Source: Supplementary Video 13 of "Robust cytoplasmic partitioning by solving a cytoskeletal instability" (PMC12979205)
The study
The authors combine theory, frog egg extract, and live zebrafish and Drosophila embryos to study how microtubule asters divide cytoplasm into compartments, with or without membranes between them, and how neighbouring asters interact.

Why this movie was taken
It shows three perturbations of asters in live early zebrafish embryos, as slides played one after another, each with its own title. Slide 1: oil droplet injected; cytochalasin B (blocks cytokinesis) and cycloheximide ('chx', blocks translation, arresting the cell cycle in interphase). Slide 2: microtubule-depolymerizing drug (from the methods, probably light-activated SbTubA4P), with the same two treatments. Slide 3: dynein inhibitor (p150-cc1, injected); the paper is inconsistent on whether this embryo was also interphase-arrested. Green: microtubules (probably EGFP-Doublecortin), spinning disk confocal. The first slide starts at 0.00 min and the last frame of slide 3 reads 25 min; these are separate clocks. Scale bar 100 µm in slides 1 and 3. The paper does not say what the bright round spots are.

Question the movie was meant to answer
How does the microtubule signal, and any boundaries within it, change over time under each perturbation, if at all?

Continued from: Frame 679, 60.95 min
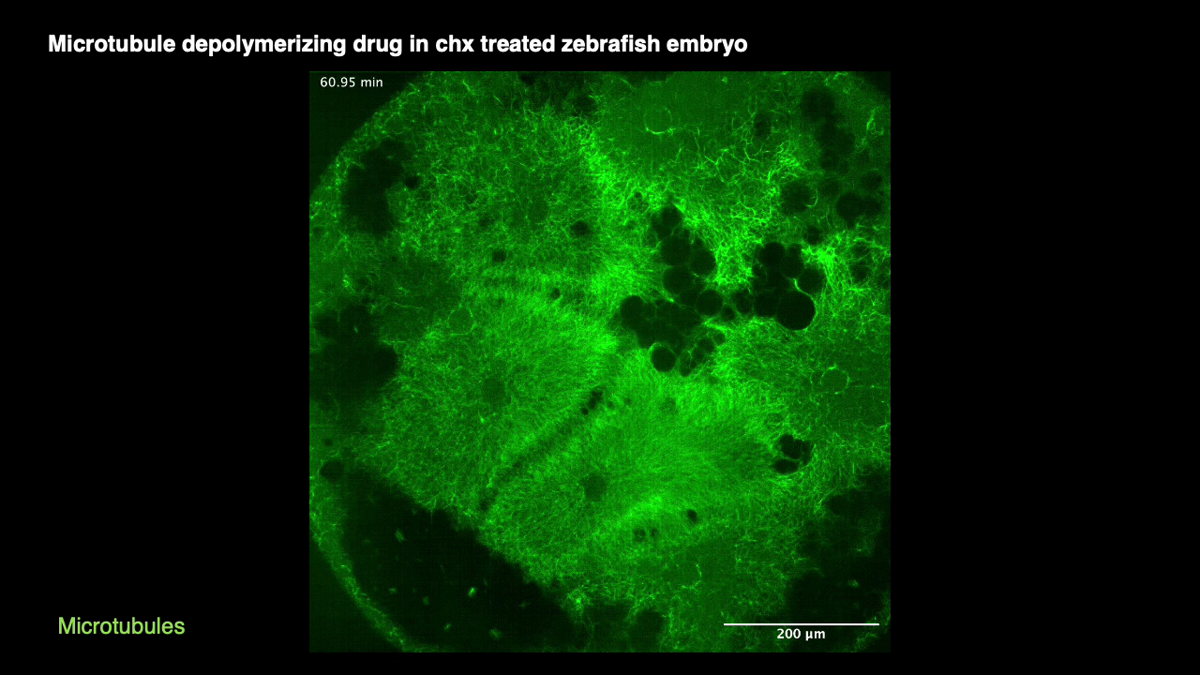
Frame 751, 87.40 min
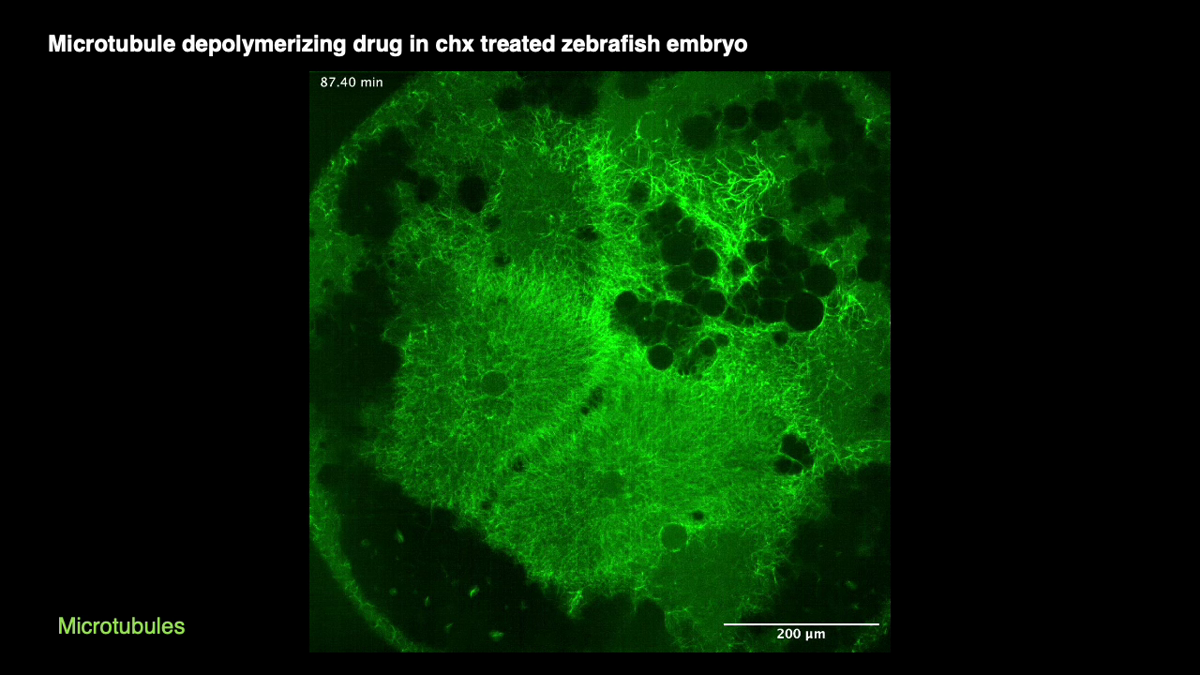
The two central asters now share almost continuous microtubules, so their partition has largely failed although each keeps its own centre. The upper band is gone by roughly 70–75 min. The last interface stays dark until about 78 min, then fills to a faint seam marked by a few dark inclusions. The two centres do not converge, staying about 190–200 µm apart, which favours growth or interdigitation at the edges over merging. One centre has gained a sharp rim, consistent with an intact interphase nucleus.

Neighbouring territories fare differently: their probable nuclei are drawn in. The disc that had entered the upper aster advances about 30 µm more by 71 min, then loses contrast. Below the lower aster, a rimmed disc as wide as the asters' own nuclei (about 36 µm) leaves its hazy territory from about 74 min and moves some 40 µm to the dense array's edge by 87 min, across the failed lower band. This suggests invasion by the stronger arrays, perhaps with dynein pulling the nuclei inward.

Elsewhere, the territory above the central asters and the area beyond the lower aster become smooth haze, while the mesh beside the inclusions coarsens into thick, branched-looking strands, probably bundled survivors. More globules appear along the margin, perhaps yolk mixing in or focus drift.

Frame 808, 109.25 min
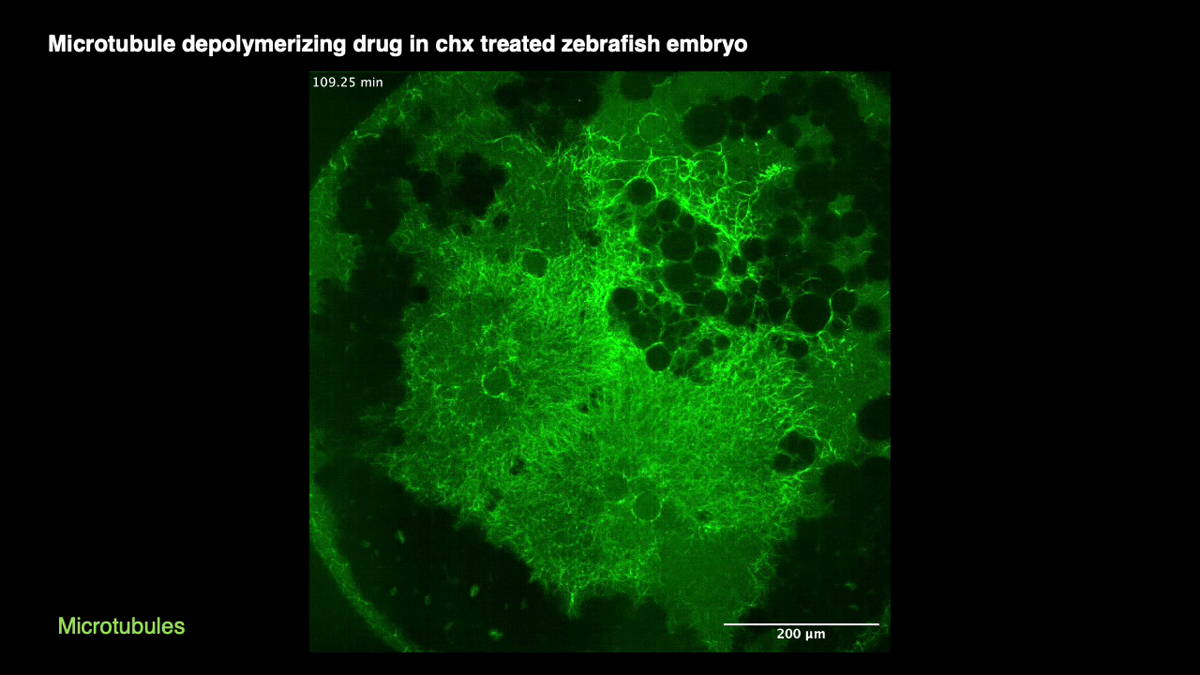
The two central asters have become a common microtubule network: the faint seam between them persists past 100 min but by 109 min is hard to trace beyond a few dark inclusions. Their centres stay about 200 µm apart, so between these two it still looks like interdigitation rather than merging. Radial order is also decaying, with the dense arrays turning into a more tangled mesh, especially at their outer edges, perhaps as centrosomal anchoring weakens or new microtubules arise away from centrosomes.

The lower aster has probably acquired a second nucleus. The rimmed disc from the territory below moves steadily about 50 µm, at roughly 2 µm/min, and ends beside the lower aster's own dim centre, which is the same size. Another rimmed disc enters the upper aster's outer flank from above from about 98 min, at nearly 3 µm/min. These discs move in different directions but each toward a central array, which argues against simple bulk drift and favours inward transport, perhaps by dynein. In the same study's undrugged arrested embryo (Supplementary Video 12), two nuclei likewise meet after the boundary between their asters fails.

Beside the inclusions, the network thins into fewer, longer curved strands, some wrapping globules, amid haze. Unstable microtubules are probably being lost while bundles survive.

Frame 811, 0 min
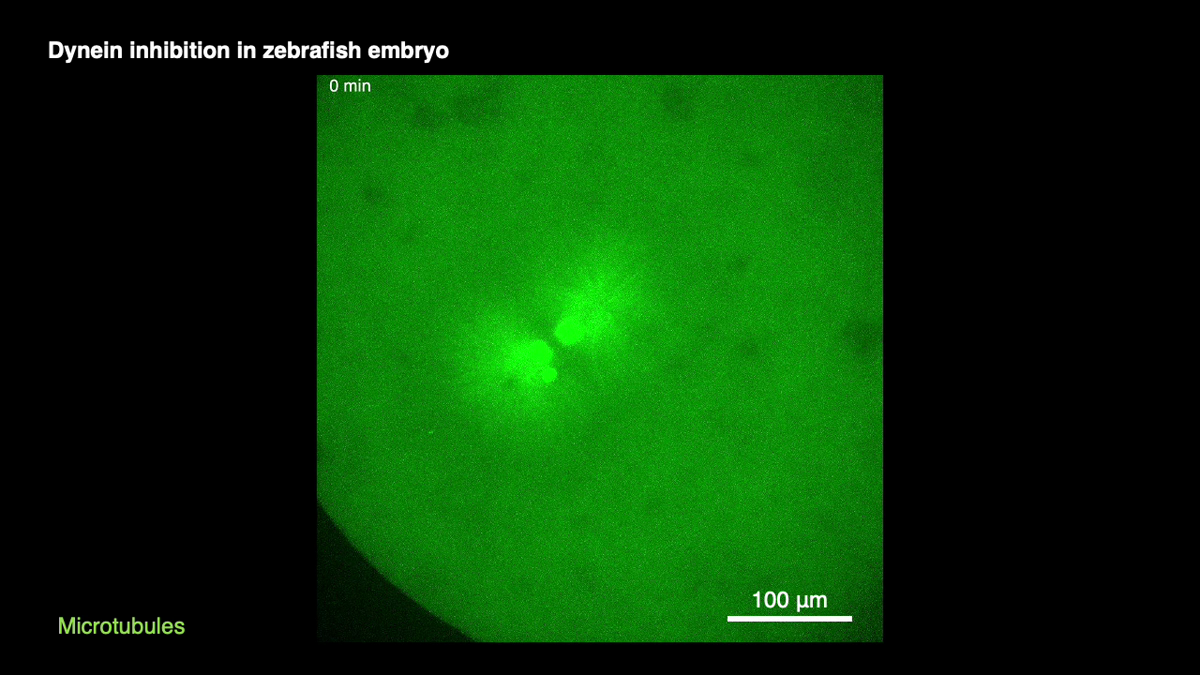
This is a third embryo, and its microtubules form just two small, closely paired asters in a cytoplasm otherwise filled with diffuse label, probably unpolymerized or unbound. Each aster reaches only about 75-100 µm, and a narrow microtubule-poor gap already separates their inner faces. That arrangement suggests early growth soon after a division, when sister asters first meet, although earlier stages are not shown.

Two bright round bodies, each about 20 µm wide, face each other across the gap, with a smaller one beside one of them. They are probably dense microtubules left from the dividing spindle: in the same study's dynein-competent embryo (Supplementary Video 1), two such bright bodies also flank a fresh interface, whereas nuclei look dim with this label. The small body could be another remnant, a droplet or an aggregate.

p150-CC1 disrupts dynein's partnership with dynactin. Dynein normally helps pull sister asters apart and centre them, so the tests are whether this pair separates, how far it expands, and whether the gap holds without that pulling. In frog egg extract, p150-CC1 alone only partly blocks this separation (PMC7759381).

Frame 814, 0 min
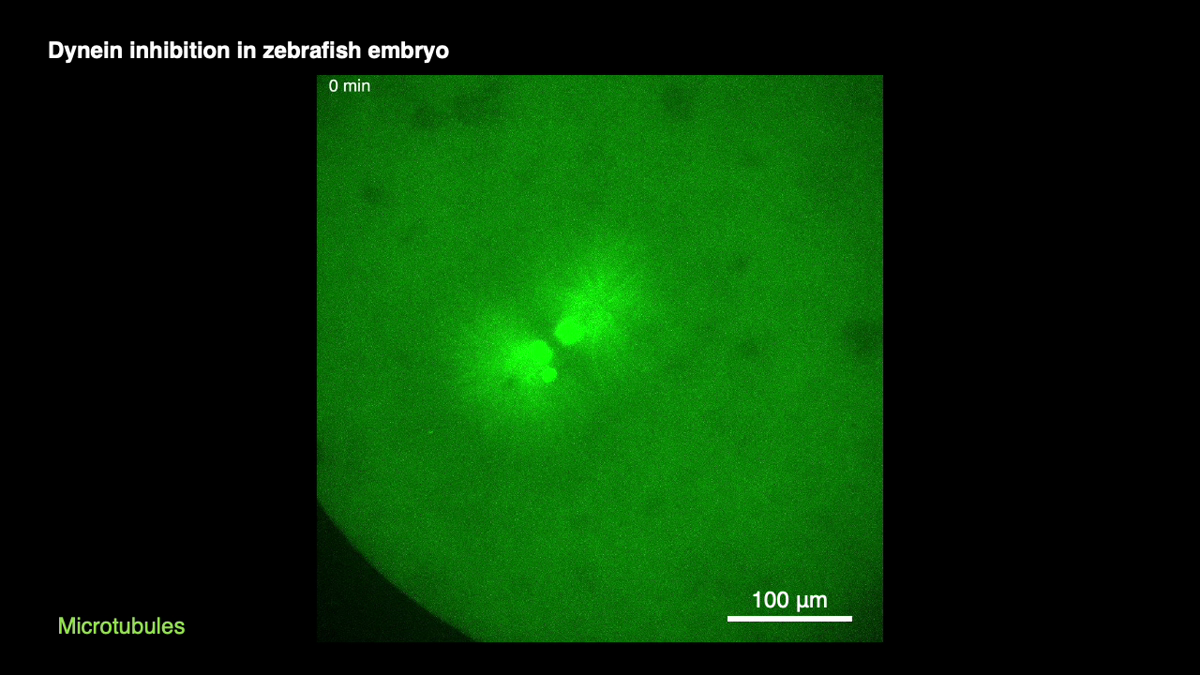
The paired asters have not visibly changed: the clock still reads 0 min, so at most a short time has passed, and this remains the starting state for the dynein test. Both asters keep their reach, the round bodies stay the same distance apart, and the narrow microtubule-poor gap between them neither widens nor fills.

The whole field is slightly dimmer, by the same amount within the asters as far from them, and the asters do not extend to match. That points to illumination or bleaching rather than microtubules taking up free label. The lack of separation says nothing yet about dynein, because even uninhibited sister asters would probably move too little to see over so short an interval.

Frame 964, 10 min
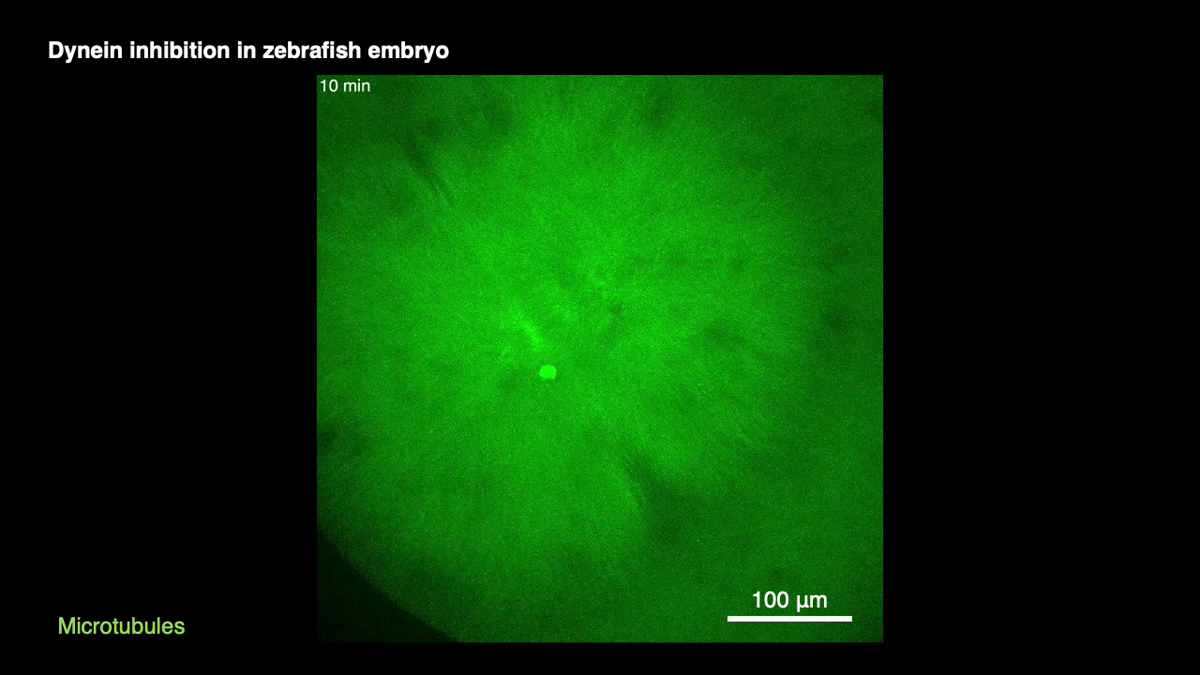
Both asters grow outward while their centres stay close together, so microtubule growth continues even though dynein-driven positioning may be impaired. Their reach roughly doubles to 150-180 µm in 10 minutes, about 10 µm/min. That is slower than the 30 µm/min or more seen in the same study's dynein-competent embryo (Supplementary Video 14) and reported in frog egg extract (PMC7759381), though the embryos may differ in more than dynein. The fronts stay dense, which suggests new microtubules nucleate away from the centrosomes as well as at them. The cytoplasm just ahead of the fronts dims, consistent with the asters taking up free label.

The boundary starts to form but does not last. At 2-5 min a faint microtubule-poor line lengthens with the fronts, then fills from its inner part outward; the central gap shallows from about 3 min and is nearly filled by 10 min. Microtubule-poor clefts remain at both outer ends, lined by fibres. In the dynein-competent embryo the matching line spans the whole interface and stays dark until mitosis. Microtubules are probably interpenetrating between the closely spaced centres here.

The two large bright bodies fade into smaller patches by 5-6 min, as spindle remnants would. The small body stays bright, fixed and separate, making a droplet or aggregate more likely.

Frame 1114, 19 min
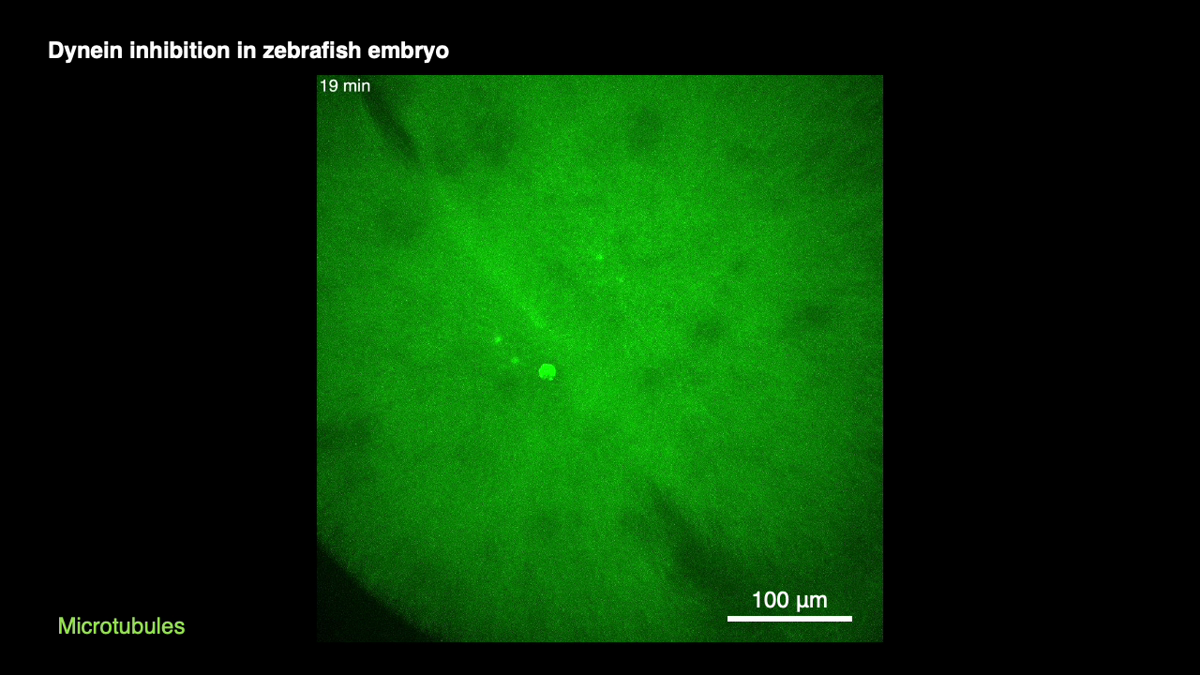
The asters keep expanding while their shared boundary stays filled, so growth is running ahead of both separation and partition. Their fronts pass out of view on most sides by about 15-16 min. The microtubule-poor clefts at either end of the interface shift outward with them, the lower one by roughly 40 µm, so microtubules are filling the interface from the centre outward. Along half of it a faint, microtubule-dense line lengthens from the earlier central streak, probably from overlapping or bundled microtubules. In dynein-competent embryos of this study such a line marks the old boundary only as the asters disassemble for mitosis; here the asters persist around it.

Two bright spots become distinct on each side of the interface by 12-13 min, about 10 µm apart, and move to roughly 22-25 µm apart by 19 min; they are probably duplicated centrosomes. The two pairs also separate slowly, from about 97 to 107 µm, so the asters have not merged at their centres. Comparable centres in two dynein-competent embryos lie very roughly 115 and 205 µm apart by the next mitosis, so impaired separation is plausible but not established. Centrosome duplication would not settle whether this embryo is interphase-arrested, since it can continue without mitosis.

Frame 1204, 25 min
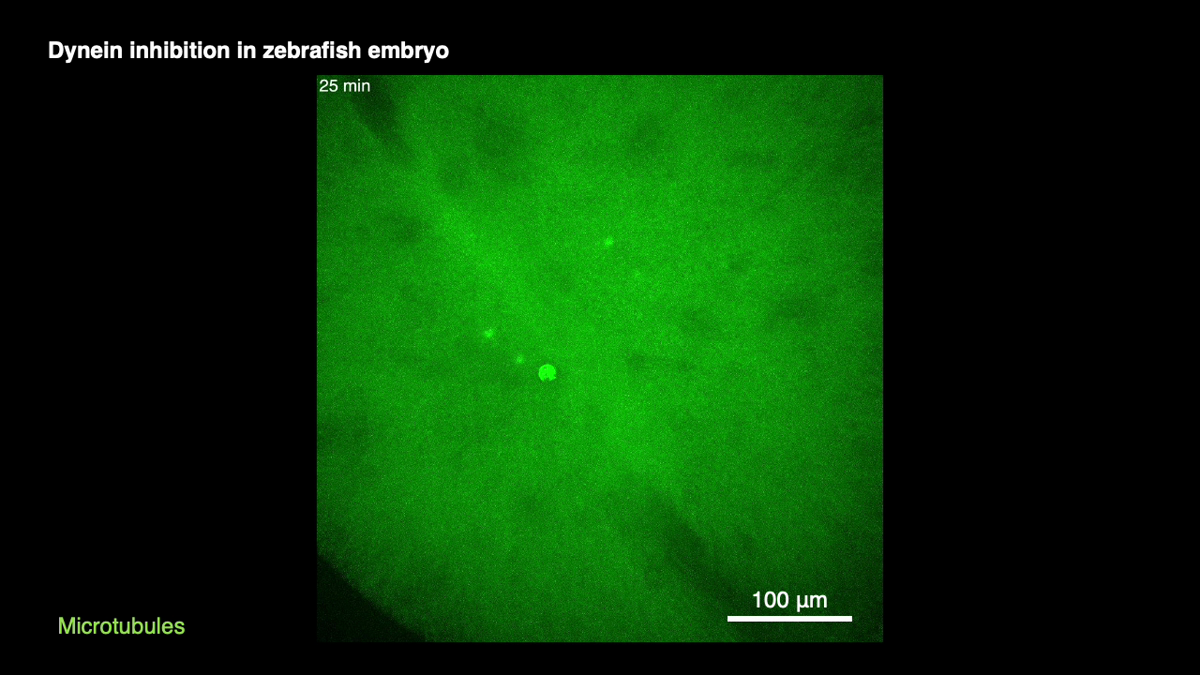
Each presumed centrosome pair is splitting further, so centrosome movement continues although the boundary between the asters does not re-form. Spacing within each pair rises steadily from about 22–25 to 32–34 µm, along an axis roughly parallel to the interface. In normal frog and zebrafish embryos, dynein pulling is thought to separate centrosomes along this axis. Here, residual dynein, kinesin-5 sliding or growing microtubules could be responsible. The pairs also keep moving apart, from about 107 to 120 µm, close to 2 µm/min. Some separation is compatible with inhibited dynein: in frog egg extract, p150-CC1 alone blocks aster separation only partly, because actomyosin contributes (PMC7759381).

The microtubule-dense line at the interface blurs by about 22 min into a broad, dim band, probably because overlapping microtubules spread or unbundle, though focus drift could contribute. The outer clefts persist and retreat slightly outward, leaving the partition incomplete. With no mitotic disassembly in 25 minutes, whereas a dynein-competent embryo in the same study (Supplementary Video 14) enters mitosis at 11–12 min, the embryo is probably interphase-arrested or slowed. Dynein's specific role still needs a matched uninhibited control.

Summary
Microtubule asters divide early zebrafish cytoplasm into territories bounded by microtubule-poor zones. Normally, mitosis resets the asters and furrows make the partition permanent. The movie's title says these perturbations enhance aster invasion. In the oil-droplet embryo, blocked in interphase without furrows, two asters keep their main boundary for 32.9 min. New boundaries enclose a probable third territory by 23.5 min, then fade by about 28–33 min, while the focal plane moves deeper.

In the drug-treated embryo, several asters start clearly separated. Peripheral boundaries blur first, the upper band disappears by 70–75 min, and the last central interface is hard to trace by 109 min. The two central asters keep their centres about 200 µm apart, but probable nuclei from neighbouring territories move into their arrays from about 38 min, as those territories thin to haze.

In the dynein-inhibited embryo, two small asters roughly double their reach in 10 min, at about 10 µm/min. A boundary begins to form at 2–5 min, then fills from the centre outward, leaving clefts only at its ends. Presumed centrosome pairs split, and the two pairs separate from about 97 to 120 µm between 13 and 25 min.

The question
Partly answered. With oil, the main boundary persists to 32.9 min while younger ones form and fade; compare 0.00, 23.50 and 32.90 min. With the depolymerizing drug, boundaries fade over 109 min, from periphery to centre, while dense asters persist; 0.00, 60.95 and 109.25 min show this. With dynein inhibition, the asters expand and their gap fills; 0, 10 and 25 min show this. This movie has no controls, but companion movies help: in an undrugged interphase-arrested embryo one young boundary also fills within about 10 min while others stay dark past 40 min, and in a cycling dynein-competent embryo the sister boundary is complete and lasts until mitosis. Drug activation and the third embryo's cell-cycle state are uncertain, and the bright spheres are only probably droplets. The changes are clear, but their causes are not.

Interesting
1. Under the drug, probable nuclei of three neighbouring territories move toward the central arrays from different directions at 2–3 µm/min; one ends beside the lower aster's own nucleus (74–109 min). Stronger asters may invade weaker ones and pull their nuclei in by dynein. Confidence is high for the movement, moderate for nuclei, low for dynein. Test with a nuclear label, tracer beads to measure flow, and dynein inhibition.

2. Dense central arrays outlast the sparse network, which becomes haze. The drug may spare anchored microtubules, or losing territories may give up their arrays. Confidence is moderate for uneven loss, low for its cause. Test with a plus-end marker and an unactivated-drug control.

3. Presumed centrosome pairs split from about 10 to 33 µm under dynein inhibition, roughly parallel to the interface. Residual dynein, kinesin-5 or microtubule growth could drive this. Confidence is moderate for the movement, low for its cause. Test with a centrosome marker, graded p150-CC1 doses and kinesin-5 inhibition.

